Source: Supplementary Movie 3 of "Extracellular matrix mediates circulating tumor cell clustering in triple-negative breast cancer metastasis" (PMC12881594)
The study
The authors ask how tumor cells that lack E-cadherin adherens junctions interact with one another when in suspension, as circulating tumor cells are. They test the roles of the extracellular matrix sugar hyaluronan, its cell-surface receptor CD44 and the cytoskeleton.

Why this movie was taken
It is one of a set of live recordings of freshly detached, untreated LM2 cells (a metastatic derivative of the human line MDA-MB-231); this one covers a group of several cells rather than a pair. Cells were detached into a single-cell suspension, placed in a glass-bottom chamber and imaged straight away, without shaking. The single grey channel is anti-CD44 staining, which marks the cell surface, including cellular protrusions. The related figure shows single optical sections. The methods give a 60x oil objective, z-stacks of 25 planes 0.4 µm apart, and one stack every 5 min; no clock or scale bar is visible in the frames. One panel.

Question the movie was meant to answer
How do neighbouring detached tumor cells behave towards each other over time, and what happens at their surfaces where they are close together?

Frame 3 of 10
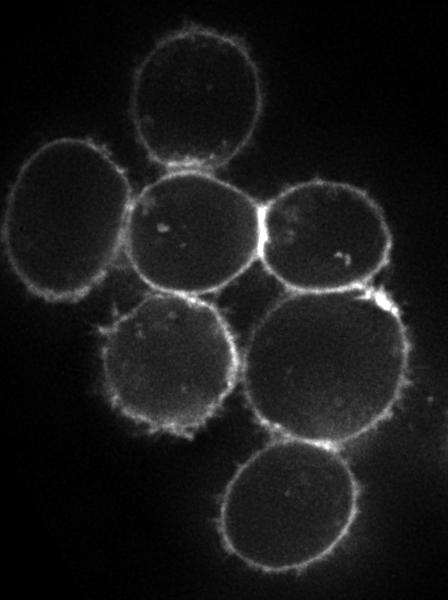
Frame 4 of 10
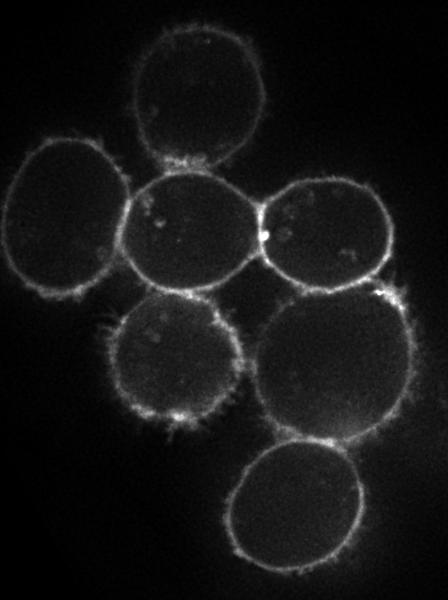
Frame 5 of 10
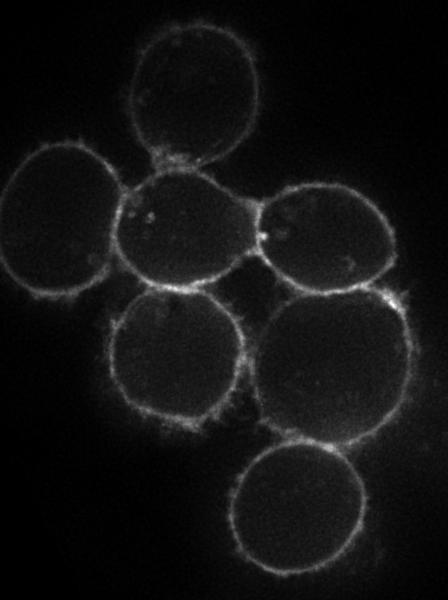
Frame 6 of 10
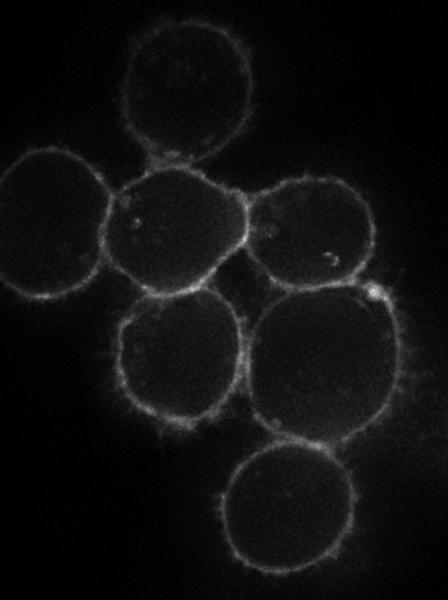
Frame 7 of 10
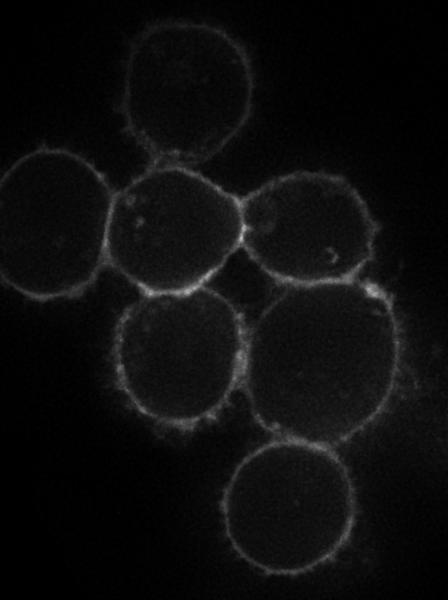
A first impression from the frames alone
Microvillus-like CD44 protrusions bridge a gap first, and a thick interlocked seam follows without smoothing. The frames show fine labelled protrusions in a narrow gap (frame 3), a short CD44-positive bridge across a wider gap (frame 4), protrusions meeting (frame 5), near-parallel edges (frame 6) and a thick patchy band (frames 7-9). The bridge survives a temporary retreat, so it behaves like a tether. The seam stays hazy instead of becoming a thin line. Inference: cells without E-cadherin may adhere by interlocking protrusions, with CD44 and its sugar coat on the tips and shafts, instead of zipping flat membranes together. Recruitment of receptor is not shown, because the seam is not much brighter than two fringed membranes should be.

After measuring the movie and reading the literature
Fringed tumor cells tether, then form thick seam
In one tumor cell pair, a short bridge of surface material holds the two cells together during a brief retreat, and a thick, patchy contact then builds between them, which is largely the process the authors themselves describe.

Detached triple-negative cancer cells lack the E-cadherin zipper, so how their surfaces first hold together matters. The first reader saw a small bridge form before a thick seam and suggested interlocking protrusions. The decisive tests, a full stack and two membrane colours, are not available, so interlocking and order are untested here.

The bridge is seen, in one joining event of one. At frame 4 the cells have drawn slightly apart. Signal across the middle of the gap is three to five times what two blurred edges would give, in two neighbouring row bands, while the gap below is dark. Something CD44-positive spans the cells during a brief retreat. It is not shown to come first. The joining cell arrives between frames 2 and 3, changing height, and by frame 3 blur explains the signal in the narrowest gap. The bridge may be a tether drawn out after a first touch.

The thick seam is also seen. In frames 6-10 it is 13-15.5 pixels wide, against 7-10 for the same cell's upper seam. It is the widest of seven contacts in three of three frames tested, but the other six spread from thin to intermediate, so there are no two clean classes. Whole-cell defocus or bleaching cannot explain it; a slanted interface could. At frame 6 there is no signal above blur between the two edges, which speaks against visible interlocking at that moment. Recruitment of receptor is not shown: the facing flank was bright before contact.

Among three other live movies, only Movie 1 shows strands in an open gap, followed by a thick seam that narrows from 17.5 to 14.5 pixels. Movie 2 ends in a thin line of 7-8 pixels. Movie 4's contact is saturated. So 'without smoothing' describes this one contact, which by the paper's timing may still be maturing.

The paper reports the process and cites this movie for it: contact through protrusions, approach, then a widening interface within 30-45 minutes. Its electron microscopy orders contacts from tip-to-tip to flat membrane, its model draws the same sequence, and Fig. 5q shows connecting protrusions in cells from blood. CD44 knockout and latrunculin supply the controls the reader asked for. The Discussion compares this with E-cadherin zippers.

What remains is small: one retreat held by a bridge, and one cell with unequal seams, each seen once in one plane. Geometry or contact age could explain the second (inference). I score it low: largely sound, and already the authors' own conclusion.

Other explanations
1. Tilted interface: the plane cuts a slanted membrane pair. For: the joining cell changed height at frame 2 and the two cells differ in size; other contacts have intermediate widths. Against: frame 6 resolves two edges 7-9 px apart. About 0.25 as main cause of the width; untestable without the stack.

2. Flat contact above or below this plane came first. For: arrival unseen, and frame 3 edges already within blur. Against: Movie 1 shows strands in an open gap, also in one plane. About 0.25.

3. The frame 4 bridge is a retraction fibre left after a touch at frame 3. For: the pixel order is close approach, then gap with bridge. Against: nothing measured. About 0.4 for the bridge; compatible with a tether.

4. CD44 recruitment or antibody crosslinking. Against: facing flank already at 1.87 before contact. The ratio does rise from 1.0 at frame 4 to 2.0 at frames 9-10, so a small effect is not excluded. About 0.1.

5. Optical blur alone. Sufficient at frame 3, rejected for the frame 4 bridge.

These overlap and need not sum to one.

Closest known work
PMC12881594 (source, opened): nearest. Same cells, same movie, same claim of protrusion-first contact and sliding maturation. Differs: end state is flat membrane plus desmosomes; seams of one cell are not compared in the parts read.
PMC10861091 (opened, passages): Xenopus gastrula contacts are largely matrix-mediated, many depend on hyaluronan, and adhesion is modelled as interdigitating matrix. Differs in tissue and in units (matrix, not protrusions).
PMC4891134 (opened, passages): detached breast tumor cells make tubulin-based microtentacles that promote aggregation. Differs in cytoskeleton.
PMC7409202 (opened, passages): filopodia growth follows hyaluronan synthesis but not CD44. The passages read do not address contact formation.
PMC10036606 (abstract only): T cells use microvilli to breach a model glycocalyx and form small contacts.
PMC8120216 (abstract only): aggregation of CD44-positive cells in triple-negative cancer; no seam structure in the abstract.
Left as new: only the retreat held by a bridge (1 event) and unequal seams on one cell (1 cell).

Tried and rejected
Raw peak counting along rows picked up cytoplasmic noise; replaced by edge-to-edge valleys. Blur alone: explains frame 3, not the frame 4 bridge. Whole-cell bleaching or defocus as cause of the haze: rejected, as the same cell's other seam stays thin. Recruitment from brightness: not supported, facing flank already 1.87 before contact. Two distinct seam classes: rejected, since the seven contacts give a spread of widths; the top-middle line sat partly off its contact, so that value is weak. Blur model at frames 9-10 unreliable at low signal and not used. Circle-fit gaps turn negative from frame 5 and were not used after frame 4. Movie 4 contact: viewed in the CD44 channel, saturated, not measurable.

